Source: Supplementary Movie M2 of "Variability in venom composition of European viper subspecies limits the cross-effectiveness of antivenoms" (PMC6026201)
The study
The authors compare the venoms of two European vipers, Vipera aspis and Vipera berus, in biochemical assays, on cultured neurons and in mice, and test two antivenoms against them.

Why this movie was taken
It is one of a set of live-imaging tests of whether a venom acts on neurons. Primary rat cerebellar granule neurons, 6 to 8 days in culture, were put in a saline solution containing whole V. aspis venom (35 µg/ml). Companion movies use a purified snake neurotoxin (β-bungarotoxin), V. berus venom, or fractions of V. aspis venom. One field, one panel, greyscale; no fluorescent marker is mentioned and the image looks like transmitted light. Inverted microscope, 63x oil objective. Five frames; the printed clock runs from 0 to 60 min. No scale bar is visible in the frames shown.

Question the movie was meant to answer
Does V. aspis venom change the appearance of these neurons within an hour, and if so, how, when and in which parts of the cells?

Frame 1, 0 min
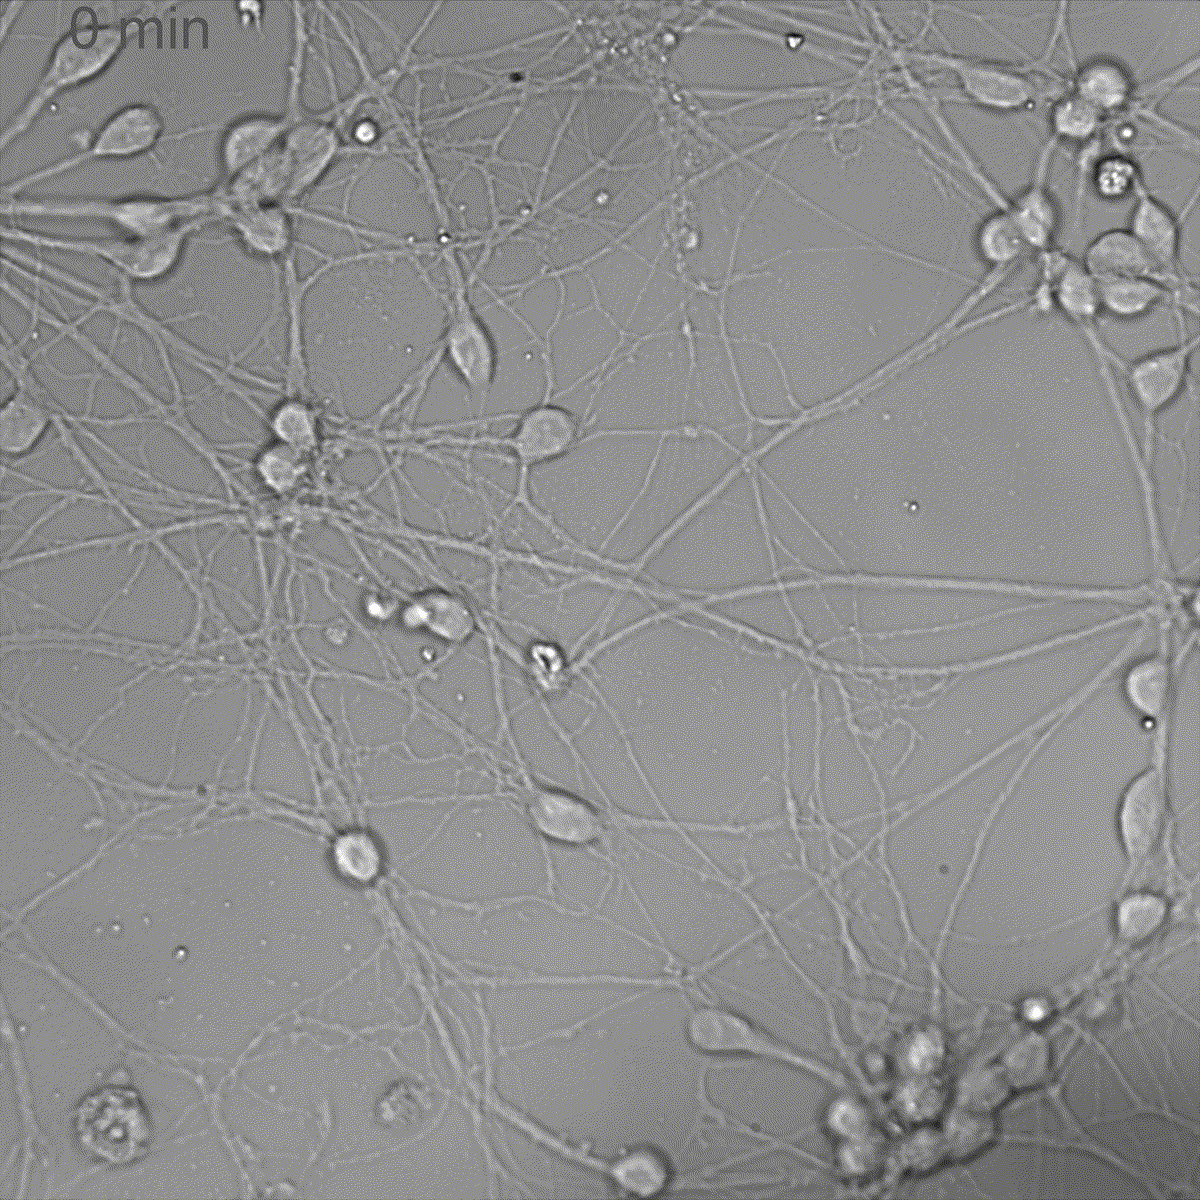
These cerebellar granule neurons have wired themselves into a dense network: small oval cell bodies, single or clustered, send out thin neurites, many bundled into taut cables that link one cluster to the next. At 6 to 8 days in culture such neurons normally form glutamatergic synapses, whose small boutons along the axons release and recycle vesicles. Transmitted light cannot identify synapses here, or reliably separate axons from dendrites, but it does report cell outline and thickness.

The venom will test how well the neurons hold their membranes and ion balance. Some viper venoms contain phospholipases A2 that hydrolyse membrane phospholipids; in other neuronal cultures, neurotoxic ones such as β-bungarotoxin let calcium in and make axons and terminals swell into rounded bulges. Whole venom also carries proteases, which could instead loosen cells from the substrate or one another.

At time zero most neurons look healthy. Their somata have smooth, continuous outlines, and in the close-up their neurites run thin, fairly even and unbroken, with no regular row of swellings. A few shrunken or granular bodies, and gritty material beside some clusters, are probably cells and neurites that died earlier in culture, so they should not be counted as venom damage.

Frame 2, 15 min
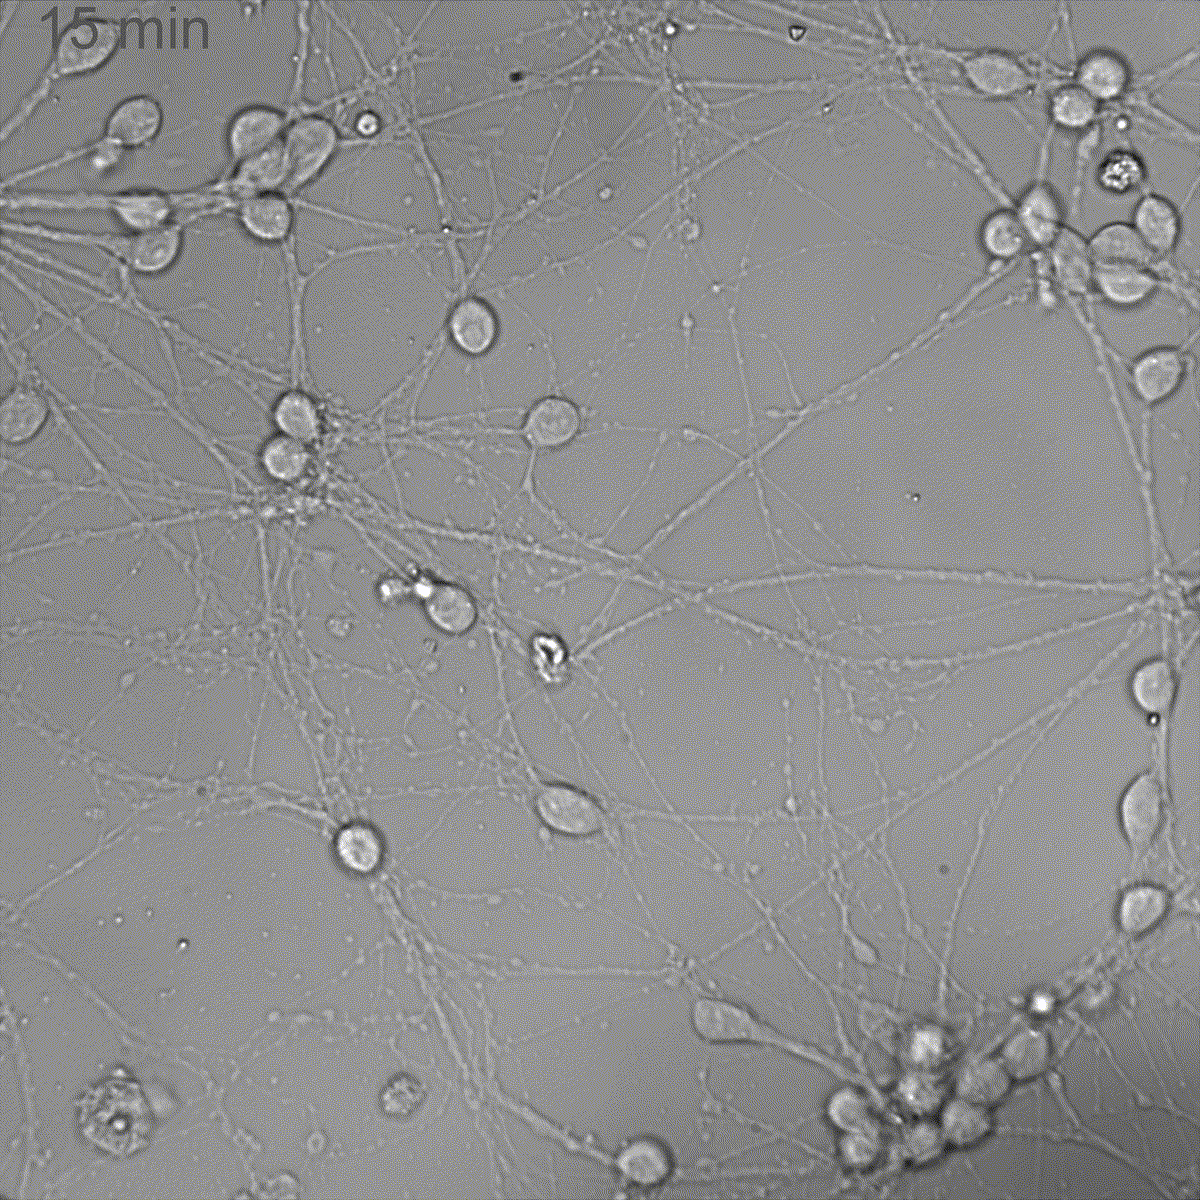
Within 15 minutes the neurons are losing control of their shape, and the neurites are hit hardest. Many fine branches that ran smooth and continuous are now beaded, broken into dotted lines or no longer traceable, and some carry distinct rounded bulges. A slight focus shift could hide some thin branches, but would not make discrete bulges. The thick cables still link the clusters, though their edges have become knobbly.

The somata respond too: many are rounder, and the spindle-shaped neuron between the upper clusters has become a compact oval and lost its tapered lower end. Most stay in place with intact outlines, so this is not wholesale detachment or lysis.

Bulging fits phospholipase damage that lets in calcium and water and disrupts the cytoskeleton, probably in thin processes first because they have little volume to buffer the load. Rounding could reflect swelling, lost neurite tension or proteolysed adhesions; glutamate released by injured neurons might add to the damage.

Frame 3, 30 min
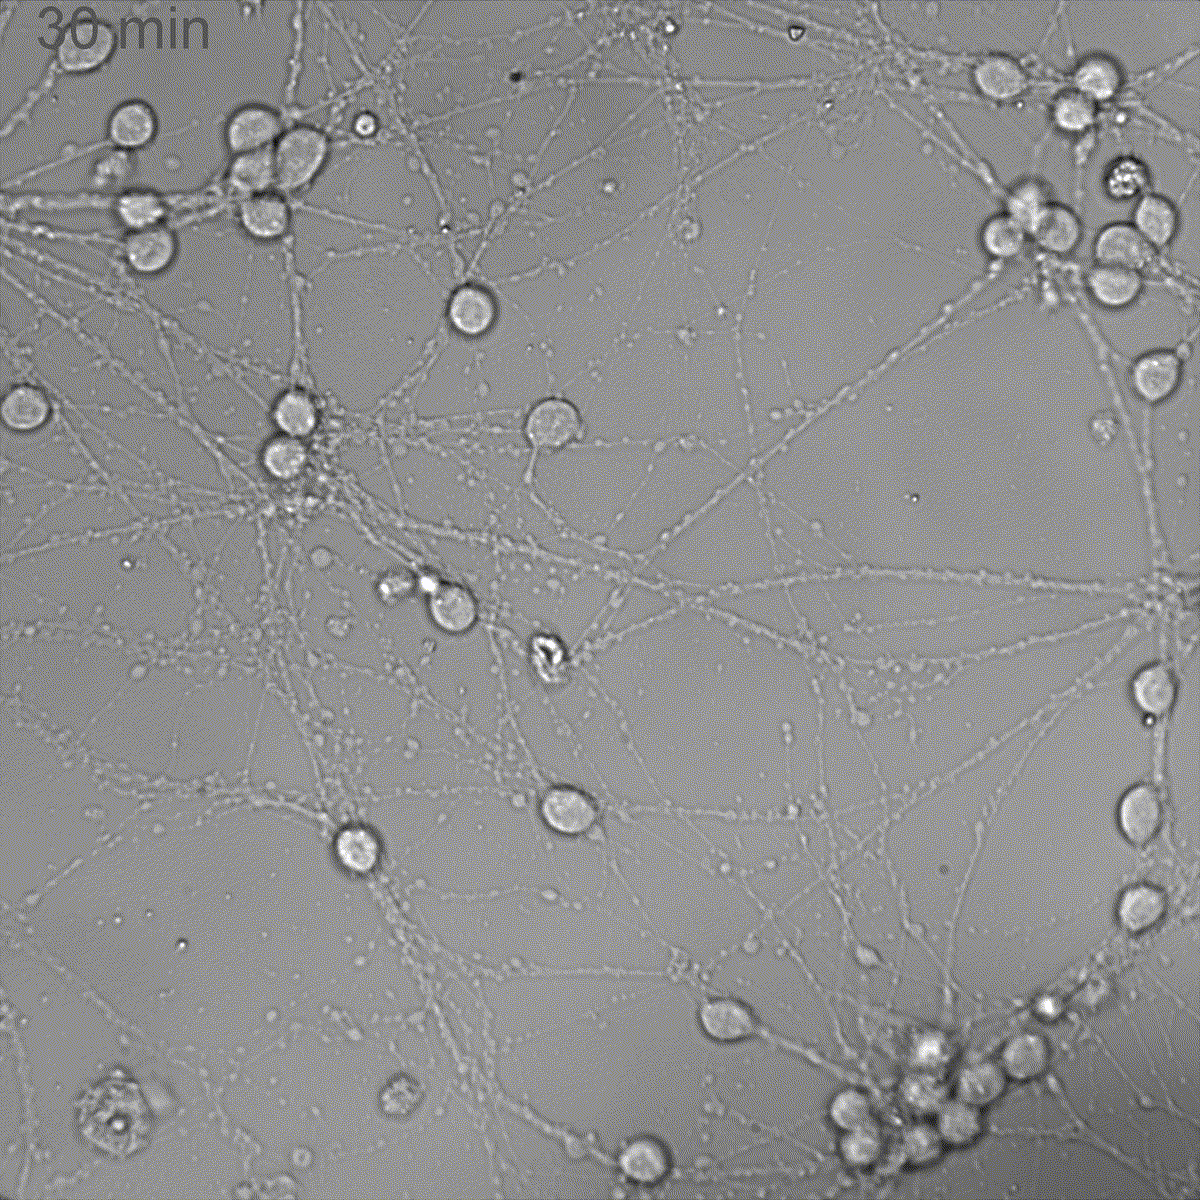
The damage is spreading from the fine branches into the main cables while the somata let go of their stretched shapes. The cables joining the clusters, only knobbly at 15 minutes, now carry rounded bulges along much of their length, and more thin branches between them are reduced to rows of dots or gone. The beads form along neurites that largely keep their course, so these processes are failing in place rather than being reeled in. This fits continuing membrane injury with ion and water entry, and probably local microtubule breakdown.

In the upper right cluster, a flattened, elongated neuron has become a sphere and drawn against its two neighbours, opening a gap to the others. The tapered neuron beside the lower cluster has also shortened. Rounding without obvious enlargement favours lost adhesion or cytoskeletal tension over swelling alone, though cell height is unseen. Most somata keep sharp, continuous outlines, so widespread bursting is not evident. The granular body newly beside a cable may be drifting debris.

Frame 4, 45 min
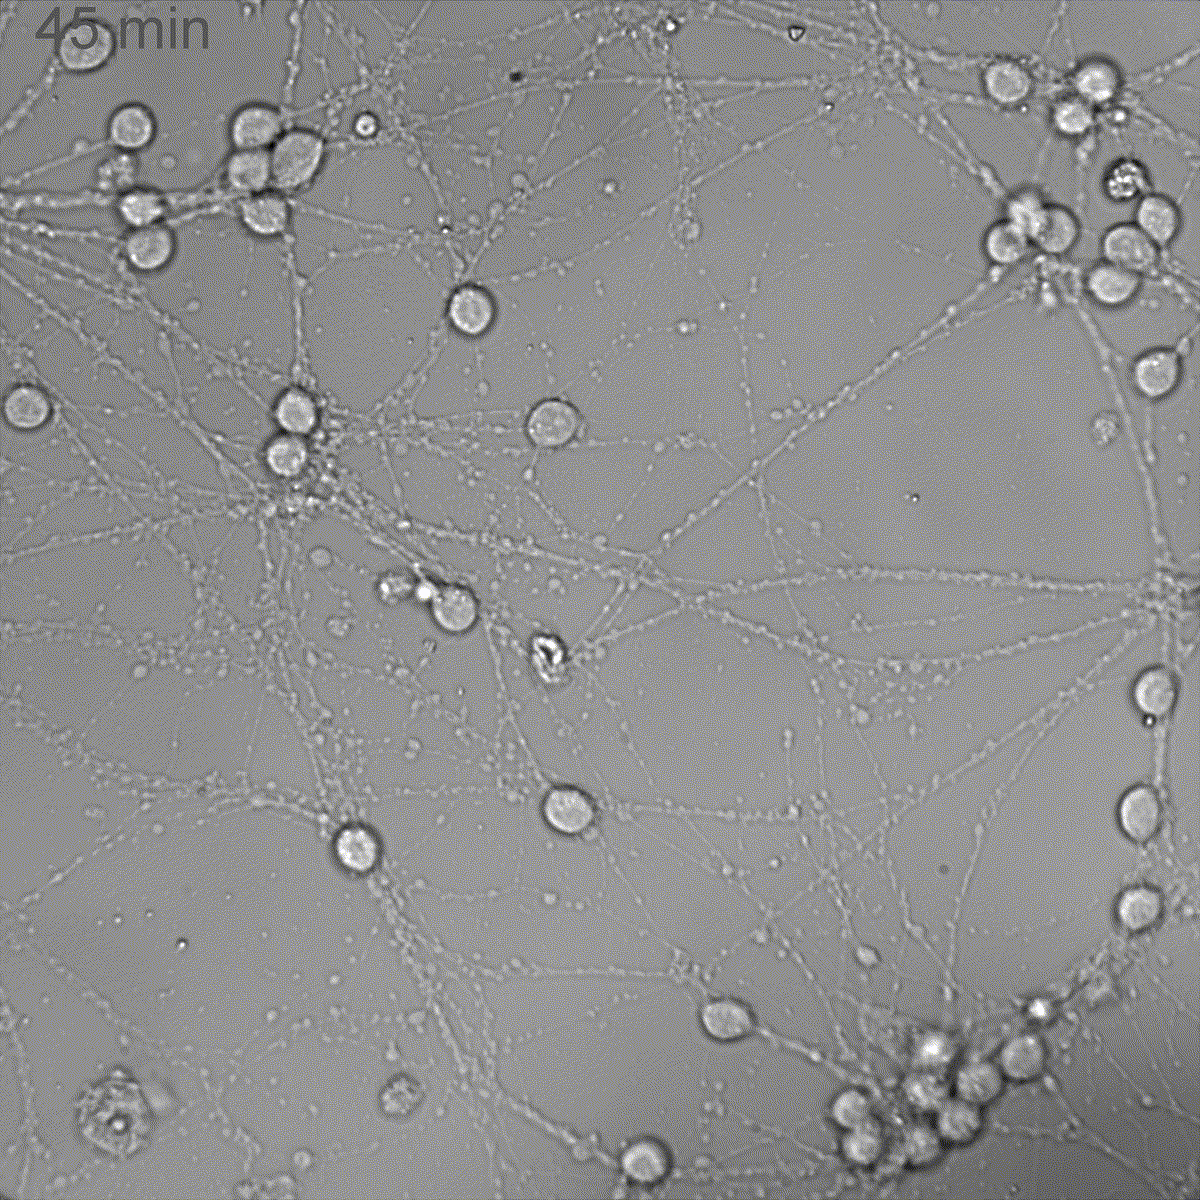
The injury has slowed: the neurons have already made most of their shape change, and this interval mainly sharpens the fragmentation of their neurites. Along the diagonal cable the bulges stand out a little more as discrete beads. A few of the finest links between beads fade further, while most thin branches crossing the cable remain as traceable as at 30 minutes. The isolated round neuron near the centre has lost the thick base of its lower process, leaving a thin link to a bead. This is probably cytoplasm and membrane gathering into swellings as the cytoskeleton between them fails, though some faint stretches may be continuous but too thin to resolve.

The somata round slightly more and keep sharp outlines; none enlarges, which argues against marked swelling. Most hold their places, but in the upper right cluster two stacked neurons round up and begin to peel apart. Neurites are therefore failing well ahead of visible soma lysis, but intact outlines do not prove viability. Beaded cables still holding their course argue against wholesale proteolytic detachment. The granular body beside the right-hand cable has stayed put, so it is attached, perhaps as a remnant, rather than still drifting.

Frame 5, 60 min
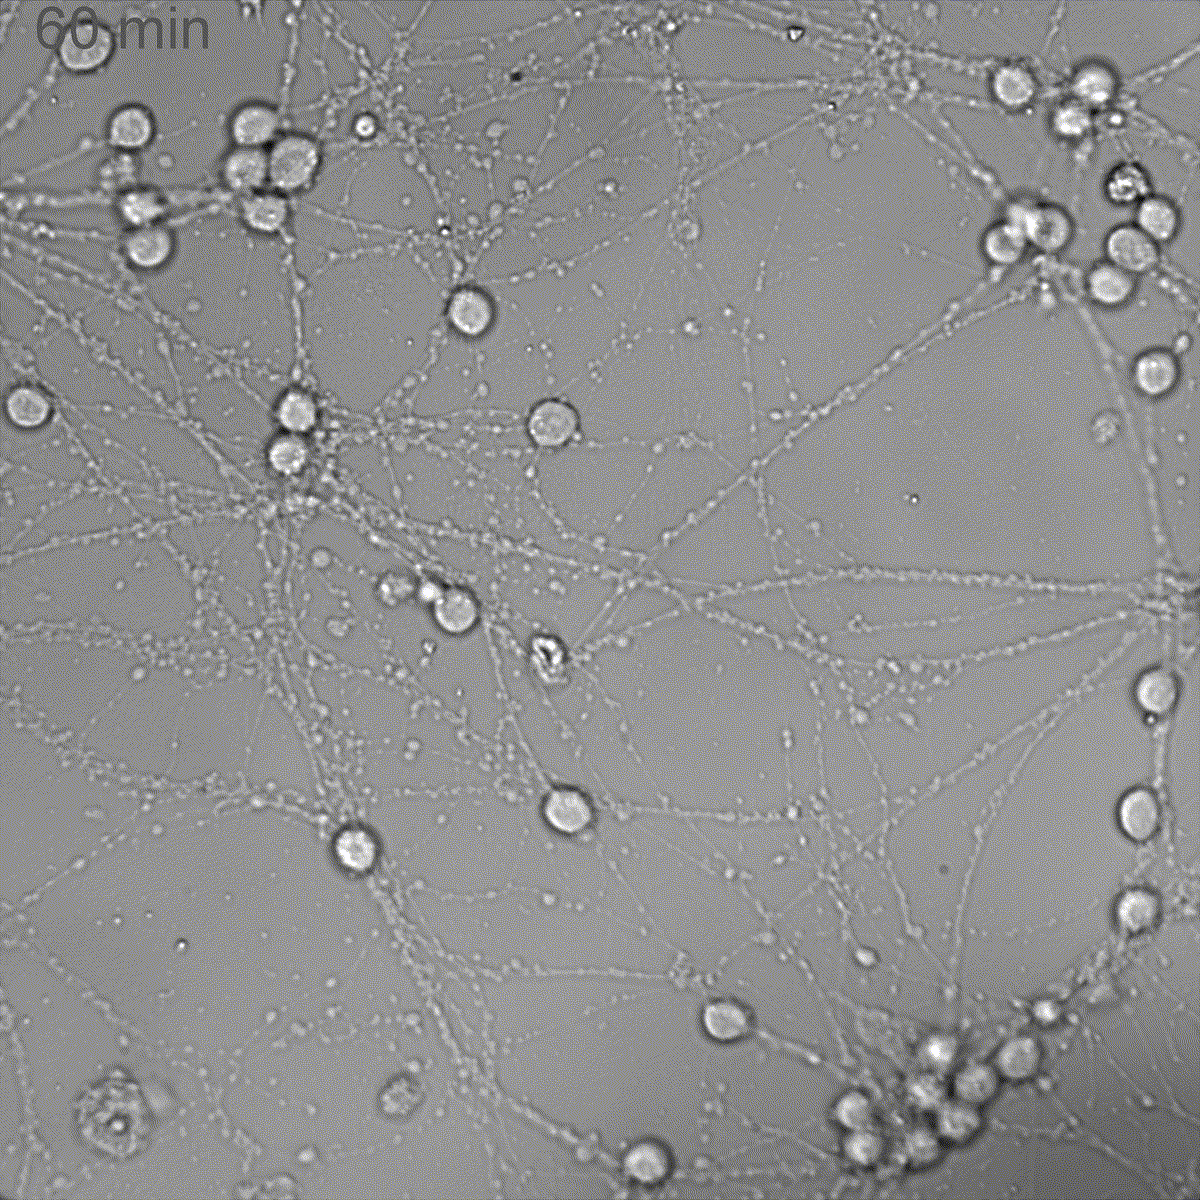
The neurons' shape change has nearly reached a plateau, but their neurites go on degrading: beads become more conspicuous along cables and fine branches, and nothing recovers. Existing beads gain contrast by roughly a quarter and more stand out, probably as membrane and cytoplasm gather into rounder, thicker swellings, although a small focus change could add to this. The finest links that faded by 45 minutes do not return.

A few somata finish rounding. The neuron below the upper right cluster goes from a slightly drawn-out shape to nearly a circle, and the largest soma of the upper left cluster loses more of its oval form. None enlarges, so lost neurite tension or adhesion fits better than swelling. The main cables keep their course.

Over the hour, beading and soma rounding both began by 15 minutes and spread most by 30, while most somata kept intact outlines. The beading fits neurotoxic phospholipase A2 better than general lysis or detachment. Shape alone cannot identify the toxin, prove cell death or replace an untreated control, and the rounding may have a separate cause.

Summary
Cerebellar granule neurons keep long, thin neurites intact through sealed membranes, ion control, microtubules and adhesion. At 0 min the network looks mostly healthy, with smooth neurites linking oval or tapered somata and only a few bodies already degenerate.

By 15 min in venom, fine neurites have beaded or faded, some carry round bulges, and several somata have rounded. By 30 min, bulges line the main cables and more stretched neurons have become spheres. Change slows by 45 min. At 60 min a few somata finish rounding, but beads become more conspicuous again and nothing recovers; focus may add to that last step. In seven separately traced somata the mean short-to-long axis ratio goes from 0.68 to 0.75, 0.83, 0.86 and 0.87, without enlargement.

Most cables hold their course and most somata keep sharp outlines. The beading fits phospholipase A2 injury, with calcium and water entry and cytoskeletal failure. Other work shows that β-bungarotoxin and related toxins target mitochondria in cerebellar granule neurons [PMC6342964]. Those steps are inferred here, and glutamate or proteases could contribute, especially to rounding.

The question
Yes: the neurons change markedly within the hour, mainly in their neurites. Comparing 0 with 15 min shows the onset, with beading and bulging of fine branches and early soma rounding; the true start lies somewhere in that unsampled gap. The 30 min frame shows spread to the main cables. The 45 and 60 min frames show soma shape nearing a plateau while beading deepens.

The movie answers how, when and where clearly, at 15-minute resolution. On cause, this field has no untreated control, but companion fields help: neurites stay largely smooth over the same hour in the other V. aspis fractions and do not bead clearly more in V. berus venom, so time in saline and imaging alone are unlikely causes. Neurites do bead with the V. aspis phospholipase A2 fraction and with β-bungarotoxin. This points to phospholipase A2 for the beading, from one field per treatment. The movie alone cannot identify the active toxin, distinguish axons from dendrites, locate synapses or establish cell death.

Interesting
1. Some somata move as they round. The spindle-shaped neuron shifts toward its upper neurites by 30 min. One in the upper right cluster stretches across to its neighbours by 15 min and joins them as a sphere by 30 min, having travelled about 1.4 cell widths. Tension in surviving neurites or cell contacts probably pulls somata whose other attachments failed. The movement is clear, the cause uncertain. Test: laser-cut those neurites, or inhibit myosin or venom proteases.

2. Neighbouring neurons round at different times: the spindle-shaped cell is compact by 15 min, the tapered one beside the lower cluster shortens by 30 min, and one below the upper right cluster becomes round only at 60 min. In the sampled somata of the companion fields, including the phospholipase A2 fraction, the mean axis ratio hardly changes, so rounding may need another venom component or a stronger dose; these neurons also started more elongated. Moderately sure. Test: recombine fractions at matched doses and image calcium and adhesion.

3. A large bulge on a neurite above the lower cluster is elongated at 15 min and compact by 30 min, then keeps contracting: its outline falls by nearly half from 15 to 60 min while its contrast doubles. It is probably rounding up into a thicker bead as its necks thin, rather than swelling. The contraction is fairly sure, the explanation a guess, and focus may affect contrast. Test: volume imaging with a membrane-impermeant dye, calcium imaging and venom washout.

